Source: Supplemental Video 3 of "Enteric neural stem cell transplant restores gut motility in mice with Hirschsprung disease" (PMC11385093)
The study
The authors inject enteric neural stem cells into the colon of Ednrb-KO mice, a model of Hirschsprung disease in which the distal bowel lacks enteric ganglion cells, and test gut contractility and motility against Ednrb wild-type and untransplanted Ednrb-KO mice.

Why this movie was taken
It belongs to a set of whole-colon motility recordings, one per group; this one is the Ednrb-KO colon without transplanted cells. The colon was removed, emptied, cannulated at both ends and laid horizontally in a bath of warm (about 36.5 °C), gassed Krebs solution, then left 15 min before filming. Single greyscale view with no fluorescent marker; a ruler in cm lies below the tissue. Recordings were 10 min long and were used to map gut diameter along the length over time; the clip's playback speed and frame interval are not stated, nor is which end is proximal.

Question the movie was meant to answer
What contractile movements, if any, does this colon make, where along its length, and do they travel?

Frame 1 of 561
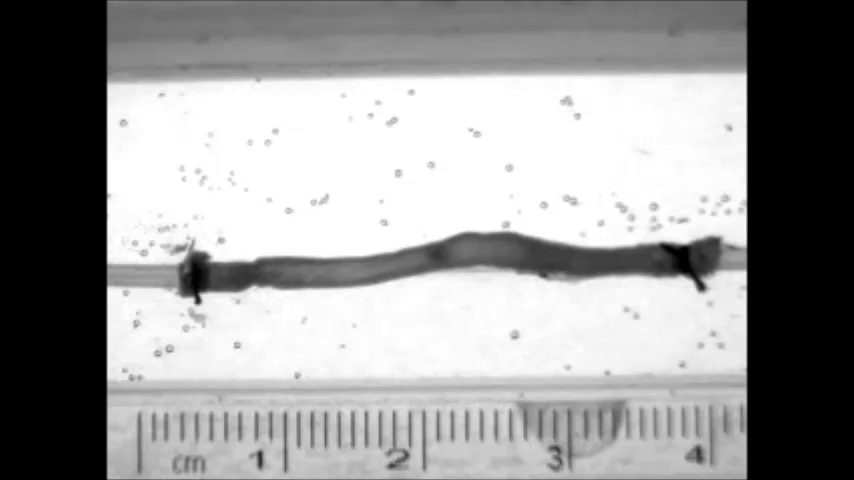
This is a whole mouse colon working without the brain or spinal cord, so any movement must come from its own wall. That wall holds circular and longitudinal smooth muscle, pacemaker interstitial cells of Cajal (ICC) and, normally, the enteric nervous system. In a wild-type colon, enteric circuits excite muscle on the oral side of a stimulus and inhibit it on the anal side, producing contractions that propagate along the gut. Ednrb loss stops neural crest-derived progenitors from colonising the distal bowel, so that stretch lacks ganglia, while its muscle and ICC remain and can still produce myogenic contractions. Tonic neural inhibition should also be missing there, favouring a narrowed, contracted segment. The recording asks whether this untreated colon contracts, where, and whether the contractions travel.

At the start, the tube is about 2 mm wide and has uneven tone or filling. Between roughly 2.1 and 2.7 cm on the ruler, the wall passes more light and bulges slightly, probably around retained fluid, with a small dark spot at one edge that could be a local constriction or a fold. The stretch beyond, toward the 4 cm tie, is darker, consistent with a thicker or more contracted wall. One frame cannot separate sustained tone from a passing contraction, and transmitted darkness cannot identify the aganglionic end.

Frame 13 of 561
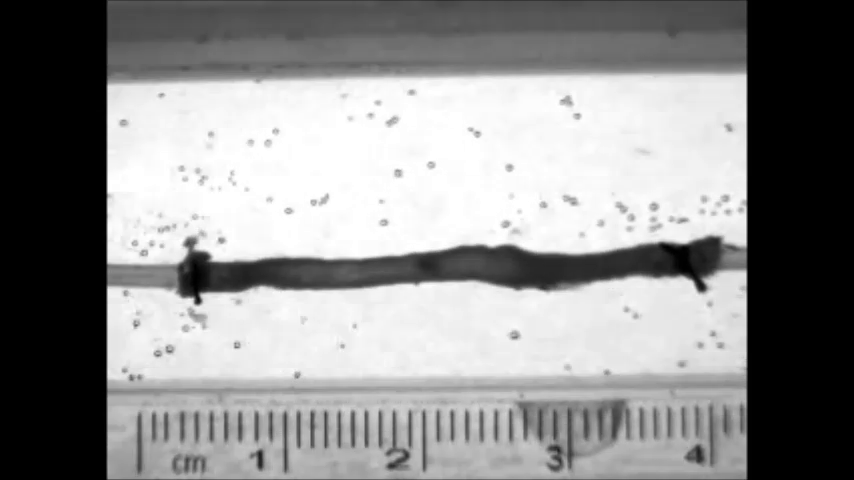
The colon's wall is active: its middle bows outward, then drops and straightens within a few frames, while both ends stay tied. The arch between about 2 and 3 cm grows and sharpens into a peak, then flattens quickly by the current frame. Because the ends are fixed, bowing implies slack and straightening implies shortening, so the longitudinal muscle has probably relaxed and then contracted, although uneven circular contraction could also bend the tube. The dark spot near 2.1 cm shifts back and forth by less than 1 mm, consistent with the wall being pulled along its length.

No deep ring of narrowing sweeps along the colon. The dark spot persists through this movement, which favours a fixed fold or lasting constriction over a passing contraction. Muscle and ICC could generate such movement without ganglia, but surviving proximal neurons could also contribute. The whole image darkens after the first frame, so darkening alone does not show increased tone.

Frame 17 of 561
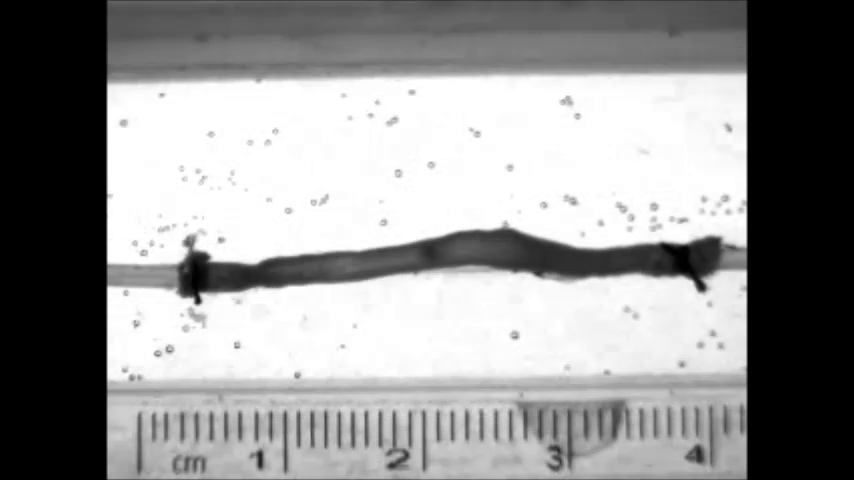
The colon bows again, so the straightening in the last note was one phase of a repeating movement. The stretch between about 2 and 3 cm rises by roughly 1 mm, mostly in one step, then holds nearly steady before lifting slightly more. With both ends tied, this fits renewed lengthening as longitudinal muscle relaxes, but circular muscle squeezing a fluid-filled tube could also lengthen it.

A second site now supports some circular activity: near the 1 cm end, the wall narrows at about 0.8 cm, leaving a step where it meets the wider tube beyond. This is probably a shallow, local circular contraction, although bending at the tie could contribute. It stays roughly in place over these frames rather than sweeping along the colon. The dark spot near 2.1 cm moves with the wall, still favouring a lasting feature. Myogenic activity is enough to explain both movements, but the frames cannot exclude input from surviving neurons.

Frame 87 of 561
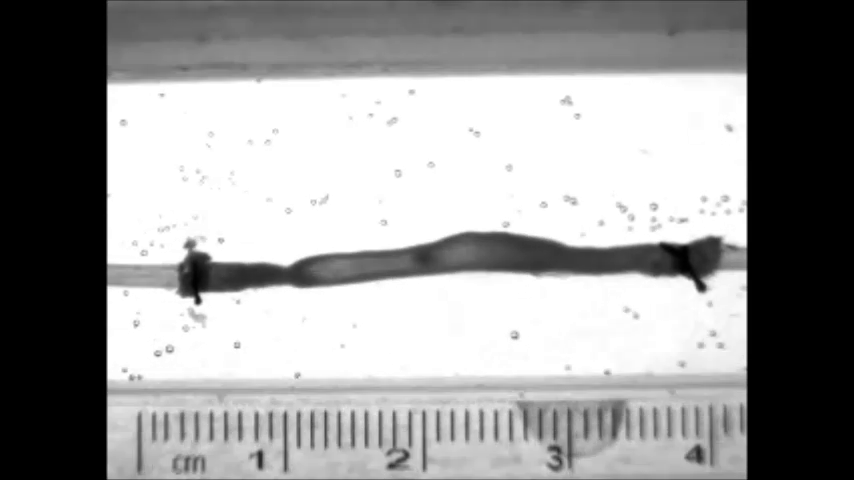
The circular muscle near the 1 cm end is now producing a local contraction that moves slowly along the wall. The constriction first stays near 0.8 cm, then advances to about 1.0 cm over the second half of the interval, deepening into a clear neck about 1.3 mm wide. The earlier description of this site as stationary held only for those frames, and bending at the tie no longer explains it.

Ahead of the neck, the wall becomes paler and fuller, and the 2.2–2.7 cm stretch widens slightly, so the squeeze is probably pushing retained fluid forward. The middle bows a little more, then settles, consistent with shifting longitudinal tone.

A travel of only about 2 mm does not make this a propulsive neural complex: ICC and coupled muscle can also carry slow contractions. Without knowing which end is proximal, its direction cannot be called oral or anal. The dark spot near 2 cm persists, still favouring a lasting feature.

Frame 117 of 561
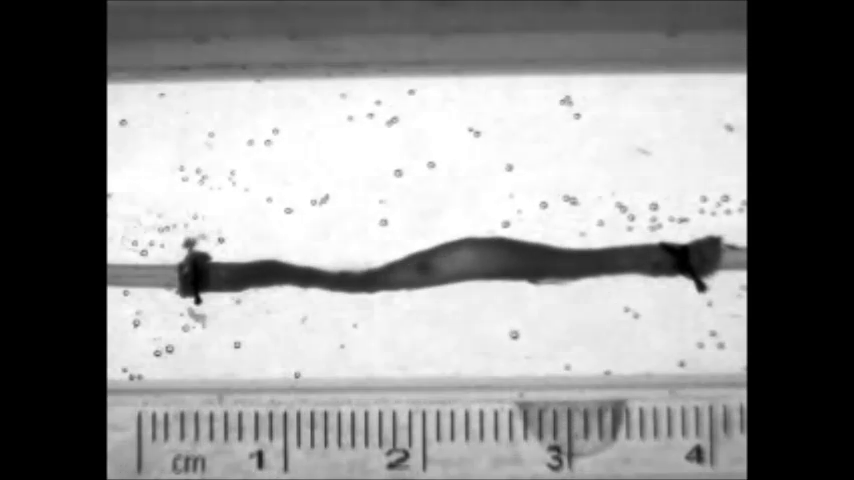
The circular muscle contraction is now clearly travelling, so the short 2 mm run described earlier was only its beginning. The leading edge of the squeeze moves from about 1.0 cm to 1.6 cm in one direction. It creeps at first, then covers nearly half that distance in the last few frames. The wall just beyond it is already tapering, so excitation may be running slightly ahead of the tightest point. Behind it, the wall first stays narrow and then partly reopens between 0.8 and 1.0 cm, to about 1.6–1.9 mm. Muscle is therefore contracting at the front and easing, though not fully relaxing, behind.

The contraction also does mechanical work. The pale, filled stretch between the neck and 2 cm empties and darkens, while the middle widens slightly, so fluid is probably being pushed ahead.

This is more consistent with organised propagation, but ICC-paced muscle or surviving ganglia near this end could each drive it. The contraction has not yet reached the persistent dark spot near 2 cm, and the stretch from 3 to 4 cm shows no matching contraction.

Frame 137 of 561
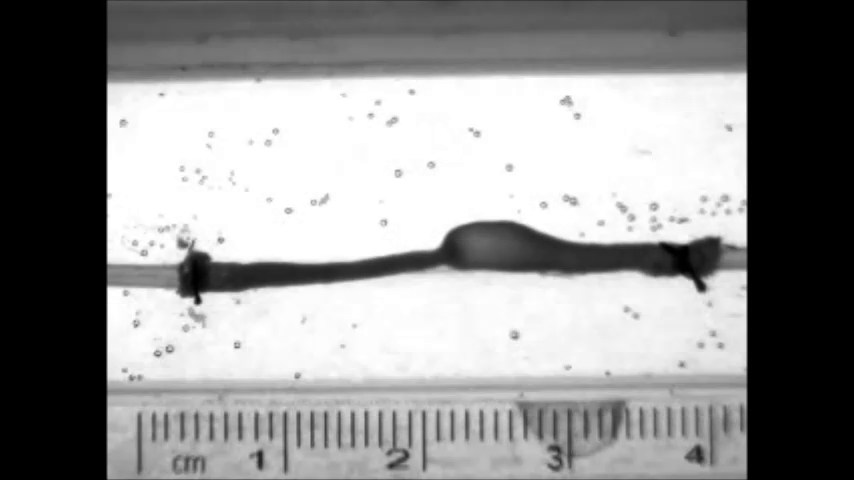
The circular muscle carries its contraction to about 2.0 cm within a few frames, then slows sharply but keeps closing new wall. Its front creeps on to nearly 2.2 cm, about 0.1 mm per frame. Two small tags on the outer wall, near 2.0 and 2.8 cm, hold their places meanwhile, so the front is advancing over the wall, with fresh muscle recruited, and not simply being carried with it. The dark spot moves away from the nearer tag and stays just ahead of the front. It is therefore more likely residue pushed along the lumen than a fixed fold.

Retained fluid distends the wall ahead into a blunt bulge about 3.5 mm wide, and the muscle must now close against that load. The wall just beyond 3 cm widens only slightly. That could mean missing relaxation ahead of the squeeze, as expected without ganglia, but a stiff wall or resistance at the outlet would look similar.

Behind the front, muscle beyond about 1.1 cm holds a long squeeze roughly 1.3 mm wide, while the stretch near 0.8–1.0 cm stays partly reopened at about 1.7 mm. ICC-paced or neural drive remains unresolved.

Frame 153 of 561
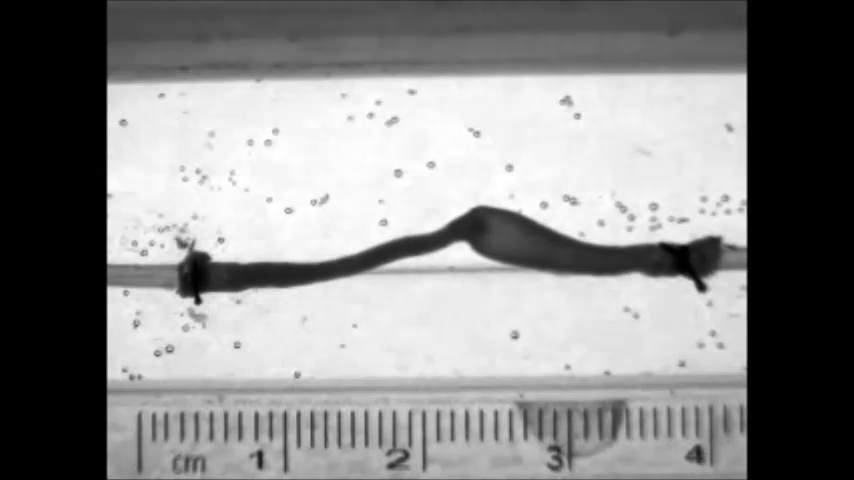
The circular muscle keeps closing against a load that moves on only slowly. The front advances from about 2.15 to 2.3 cm, narrowing wall that had been part of the bulge, and the dark spot is pushed along just ahead of it. The outer-wall tag near 2.8 cm does not shift, so recruitment of new muscle explains this advance better than shortening of the filled side. The blunt shoulder softens into a wedge as the muscle there tightens.

Until midway the colon only rocks slightly; then the junction lifts abruptly into a peak, the crest rising by about 1 mm. The tied tube gains only a little length, probably because sustained circular squeeze elongates the emptied wall slightly or because longitudinal tone falls. A full, stiffened segment meeting a narrow, flexible one would also favour a buckle at their junction.

The retained fluid is crowded toward the 4 cm tie: the bulge reaches over 3.6 mm, and the wall from 3.0 to 3.2 cm opens by about 0.2–0.3 mm. This probably reflects fluid pressing in, with no contraction there. Absent inhibitory relaxation or outlet resistance could each explain why the load moves so slowly.

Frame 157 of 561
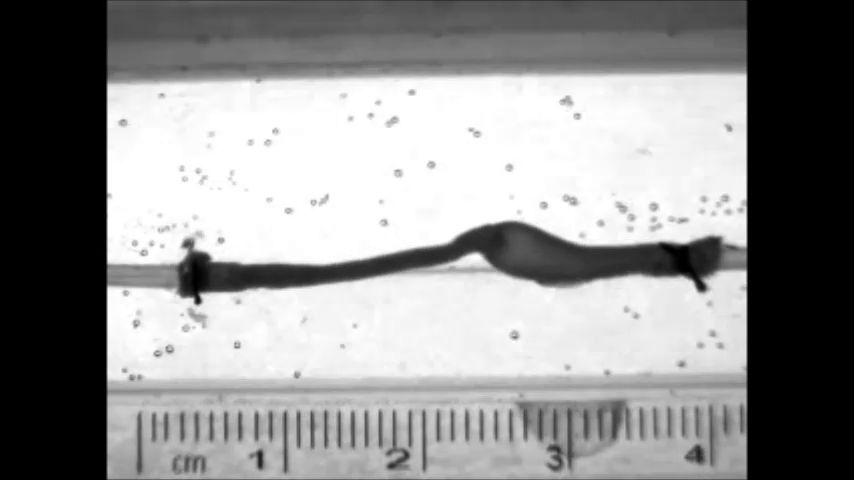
The circular muscle closes another piece of the filled segment, so the contraction is still travelling, slowly. Over these few frames the front moves from about 2.3 to 2.4 cm, the wall near 2.3 cm narrows from about 2.1 to 1.5 mm, and the wall behind keeps its squeeze. The dark spot is carried ahead to 2.5 cm. Because the outer-wall tag near 2.8 cm stays put, new muscle contraction explains this better than longitudinal shortening of the filled side.

The displaced fluid crowds forward: the wall near 2.8 cm swells by about half a millimetre, its lower edge bellies out, and the wall from 3.0 to 3.2 cm opens a little further. This is transport, but over only a few millimetres and without a clear opening toward the 4 cm tie.

The buckle relaxes at the same time, its peak sinking by about 1 mm, perhaps as longitudinal tone rises or as the bend straightens when its filled side empties. A short dark stretch with a faint dent now lies between the narrow tube and the pale bulge, as expected where muscle is just starting to contract. Whether myogenic or neural activity drives it remains open.

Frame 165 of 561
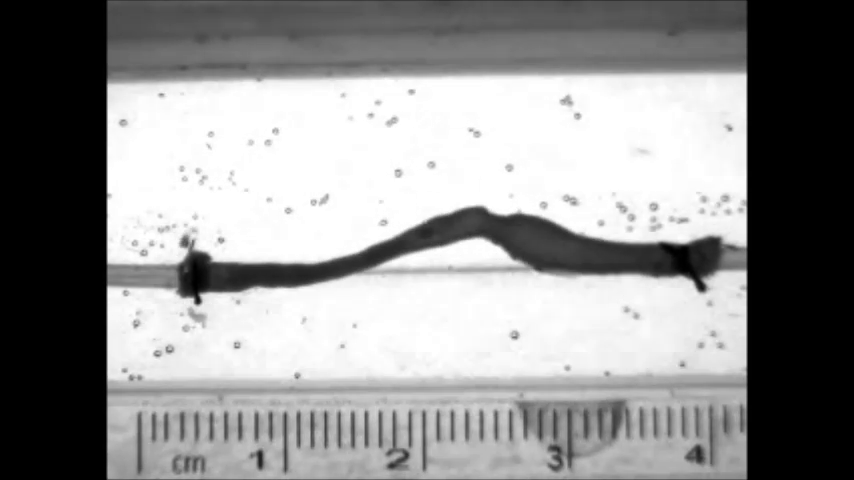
The circular muscle first pushes its front to about 2.55 cm, the farthest so far, and then part of the wall just behind it gives way. The bulge is squeezed to nearly 4 mm, then fluid appears to escape backward: the wall between about 2.0 and 2.4 cm pales and widens from roughly 1.4 to 2 mm, and the bulge starts to slim. Nearer the 1 cm end, muscle stays tightly contracted. A constriction also persists and even tightens near 2.5 cm, so the release lies behind the leading edge.

The dark spot shoots back from about 2.5 to 2.1 cm within a single frame, smearing as it passes, while the outer bend and the wall tag barely move. Residue carried by a jet of fluid fits this far better than a mark fixed in the wall.

The wall just beyond 3 cm had opened to about 3 mm and tapers to its resting calibre toward the 4 cm tie, so some fluid was forced in, but backflow proved easier than further forward movement. The contraction has therefore lost part of its transport, whether from absent inhibitory relaxation ahead or from outlet resistance. Release alone cannot distinguish myogenic from neural control.

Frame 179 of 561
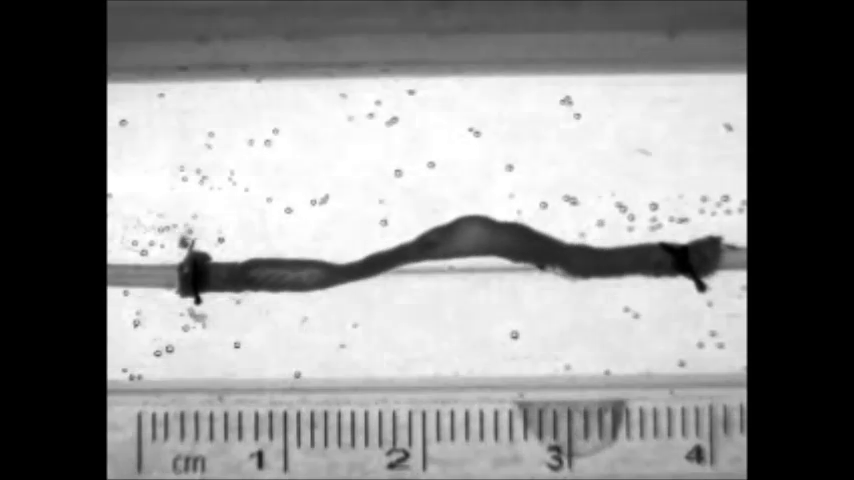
The muscle that began the squeeze now relaxes near the 1 cm end, so its grip ends in patches. Within a few frames the wall between about 0.8 and 1.3 cm pales and widens from 1.7 to about 2.3 mm, then holds. Oblique streaks appear inside it. Oblique mucosal folds mark the proximal part of the mouse colon [PMC10272736], so the 1 cm end is probably proximal and the wave has probably been running toward the anus. Muscle from about 1.5 to 1.9 cm stays narrow. The pocket gains fluid as the bulge loses it, so fluid has probably slipped through that neck, though the cannula could contribute.

Backflow continues in the middle: the wall near 2.3 cm fills to nearly 3 mm while the former bulge near 2.8–3.0 cm slims and darkens. Circular muscle there may be contracting and driving fluid back, although passive emptying would look similar. The wall beyond 3 cm returns to its earlier calibre, and no squeeze travels on toward the 4 cm tie.

The dark spot settles near 2.0 cm, probably as residue left where the flow slows. Myogenic or neural control remains unresolved.

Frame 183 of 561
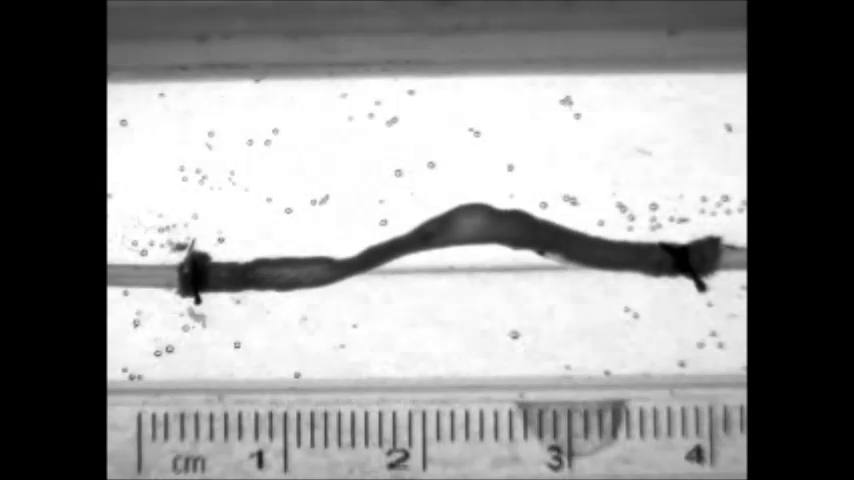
The colon bows again without any new squeeze, so this looks mainly like a change in lengthwise tone. The arch first sinks slightly, then rises for the rest of the interval to end about 1 mm higher, lifting the wall near 3 cm and smoothing the sag beyond it. The filled crest stays close to 3 mm wide and the stretch toward the 4 cm tie keeps its calibre. With the ends tied, slight longitudinal relaxation probably adds slack, although a small shift of fluid or a change in bending stiffness could do the same.

The circular muscle holds its previous pattern: the neck from about 1.5 to 1.9 cm stays narrow, and a shallow dent persists near 2.6 cm without travelling. The dark spot stays near 2.0 cm and rises with the tube, as either residue at rest in the lumen or a wall mark would. Backflow has largely paused, and with the former bulge no longer narrowing, there is less support for active contraction driving it.

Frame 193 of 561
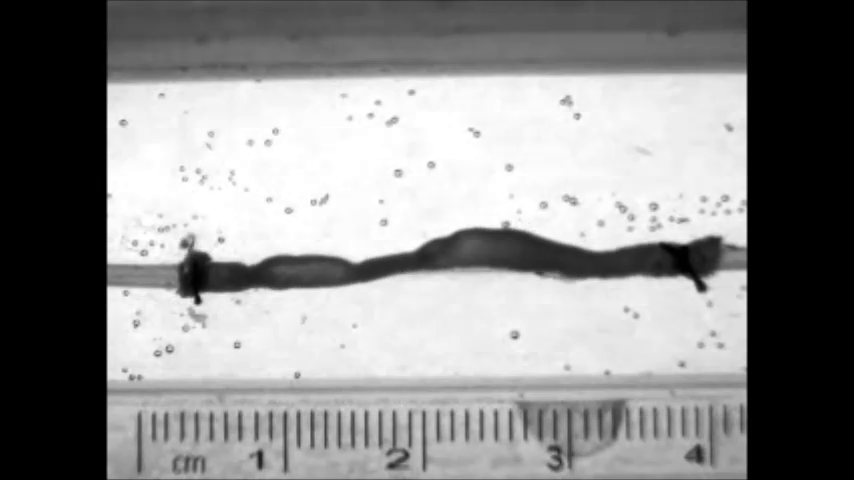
The circular muscle near the 1 cm end is active again, now in a fast, shallow rhythm. The wall near 0.8 cm pinches from about 2.1 to 1.6–1.7 mm, eases, and pinches again every 5–7 frames, close to where the first squeeze began. Slight rings also ripple through the filled pocket beside it, appearing later nearer the 1 cm tie, so they seem to run opposite to the first wave. In rat colon, shallow ripples, mostly running backward, follow each long contraction in the proximal colon [PMC3618275]. An ICC rhythm is therefore a good candidate here, though surviving neurons are not excluded.

The pocket between this pinch and the neck still held from about 1.5 to 1.9 cm becomes a rounded swelling, probably as fluid is trapped between them.

The arch drops by about 1 mm, partly recovers, then sinks again, ending nearly 2 mm lower. Because the crest keeps its calibre near 2.8 mm, longitudinal shortening explains this better than emptying. The dent near 2.6 cm smooths out with the second drop. Near 3.2 cm the wall narrows slightly, a possible weak contraction or just a bend.

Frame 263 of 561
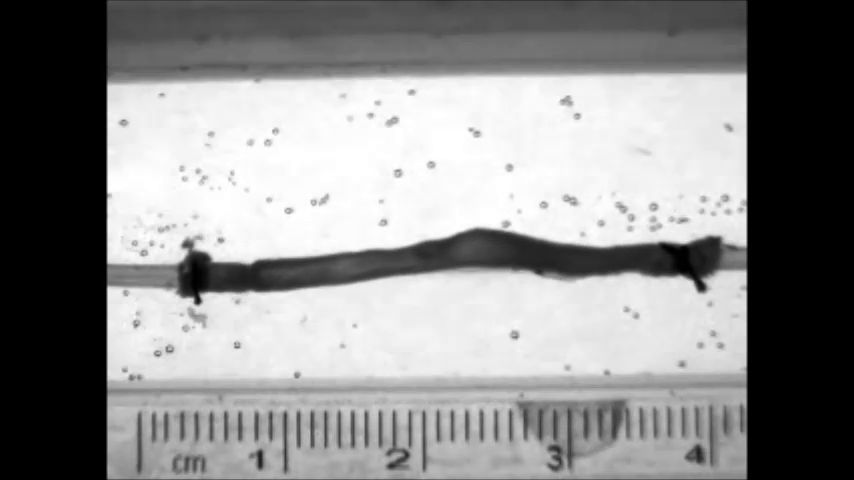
The circular muscle that held the neck from about 1.5 to 1.9 cm now lets go, ending most of the sustained squeeze. The pocket's far edge creeps outward first, reaching about 1.6 cm, and the rest of the neck then fills. By the end, a nearly even tube about 2 mm wide joins the two filled stretches. The pocket has probably shared its fluid with the slack wall.

Shallow rings keep rippling through the pocket early on, about every 7–8 frames and toward the 1 cm tie, then weaken as it flattens. On a slower scale the wall near 0.8 cm tightens, relaxes almost fully midway, and tightens again to about 1.5 mm before easing slightly by the end. None of these pinches leaves the site as the first wave did. Fast and slow rhythms at one place suggest a preferred initiation site, which ICC or surviving neurons could provide.

The middle slims slightly between about 2.5 and 2.8 cm, perhaps through slight backflow or local tone. It still bows and sinks repeatedly, consistent with fluctuating longitudinal tone. The dark spot stays near 2.0 cm. Muscle toward the 4 cm tie keeps its calibre, so again nothing visibly propagates there.

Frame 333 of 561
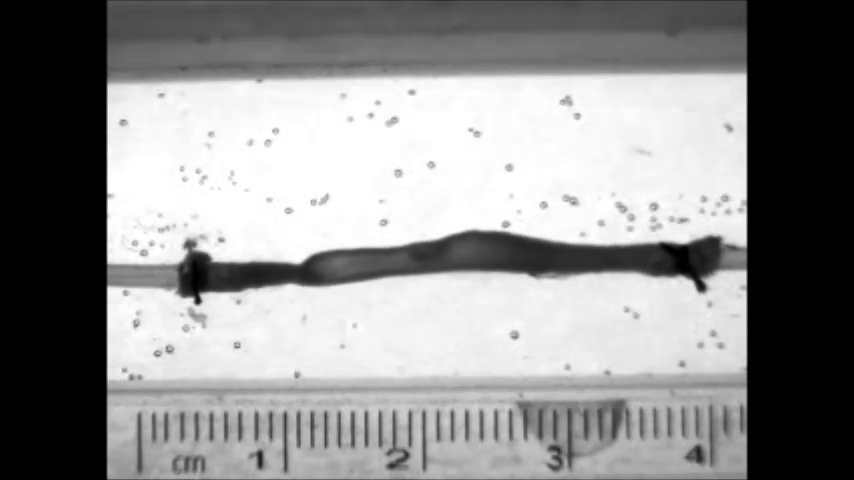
The circular muscle starts a second travelling contraction from the same region as the first, so the earlier pinches at this site were only stalled starts. The wall near 0.8 cm relaxes once more, then closes into a sharp neck and leaves, advancing steadily to about 1.15 cm at roughly 0.07 mm per frame. The first wave also crept before it accelerated, and it moved in the same direction. This repeat strengthens the case for a preferred initiation site with a consistent path of excitation.

The neck closes to about 1.3 mm while the wall behind it darkens and stays narrow, partly reopening near 0.8 cm. Ahead, the stretch from about 1.2 to 1.9 cm pales and widens modestly, and the middle stays distended, so fluid is probably being pushed forward again.

The arch sinks by about 1 mm and recovers, probably fluctuating longitudinal tone. The dark spot stays near 2 cm, and muscle toward the 4 cm tie shows no travelling contraction. ICC-paced muscle or surviving neurons could still drive this repeat.

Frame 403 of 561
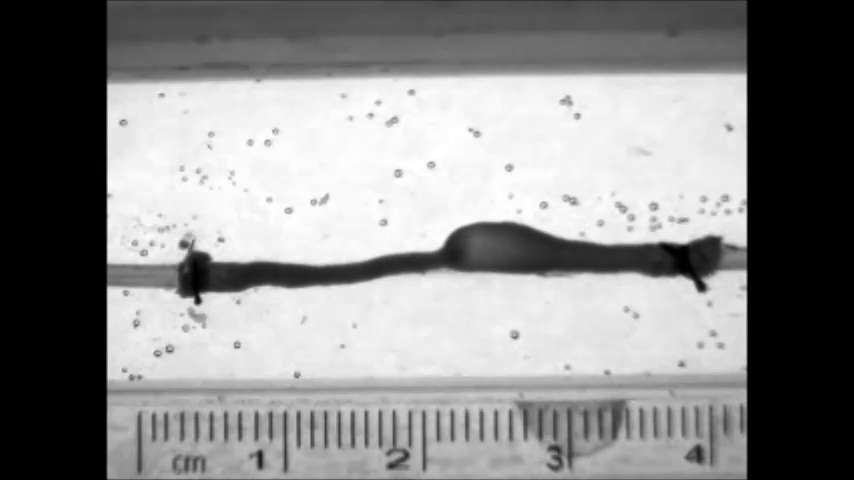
The circular muscle carries its second contraction over the same path as the first and slows at the same place. The front moves from about 1.15 to 2.0 cm, fastest near 1.5 cm, then creeps to nearly 2.2 cm. The outer-wall tags near 2.0 and 2.8 cm again stay almost still while the front passes the nearer one, so the late creep still recruits new muscle. The dark spot is pushed along just ahead of the neck, as residue in the lumen would be.

The muscle behind the front reopens slightly near 0.8–0.9 cm, leaving a long squeeze about 1.3 mm wide beyond 1.1 cm. The retained fluid collects in a blunt bulge about 3.5 mm wide, while the wall from 3 cm to the 4 cm tie neither propagates the squeeze nor clearly opens.

Slowing twice at 2 cm suggests a consistent limit to transport. It may mark a change in the wall, such as a border of innervation, or simply the point where trapped fluid offers too much resistance. Repetition does not identify ICC or surviving neurons as the driver.

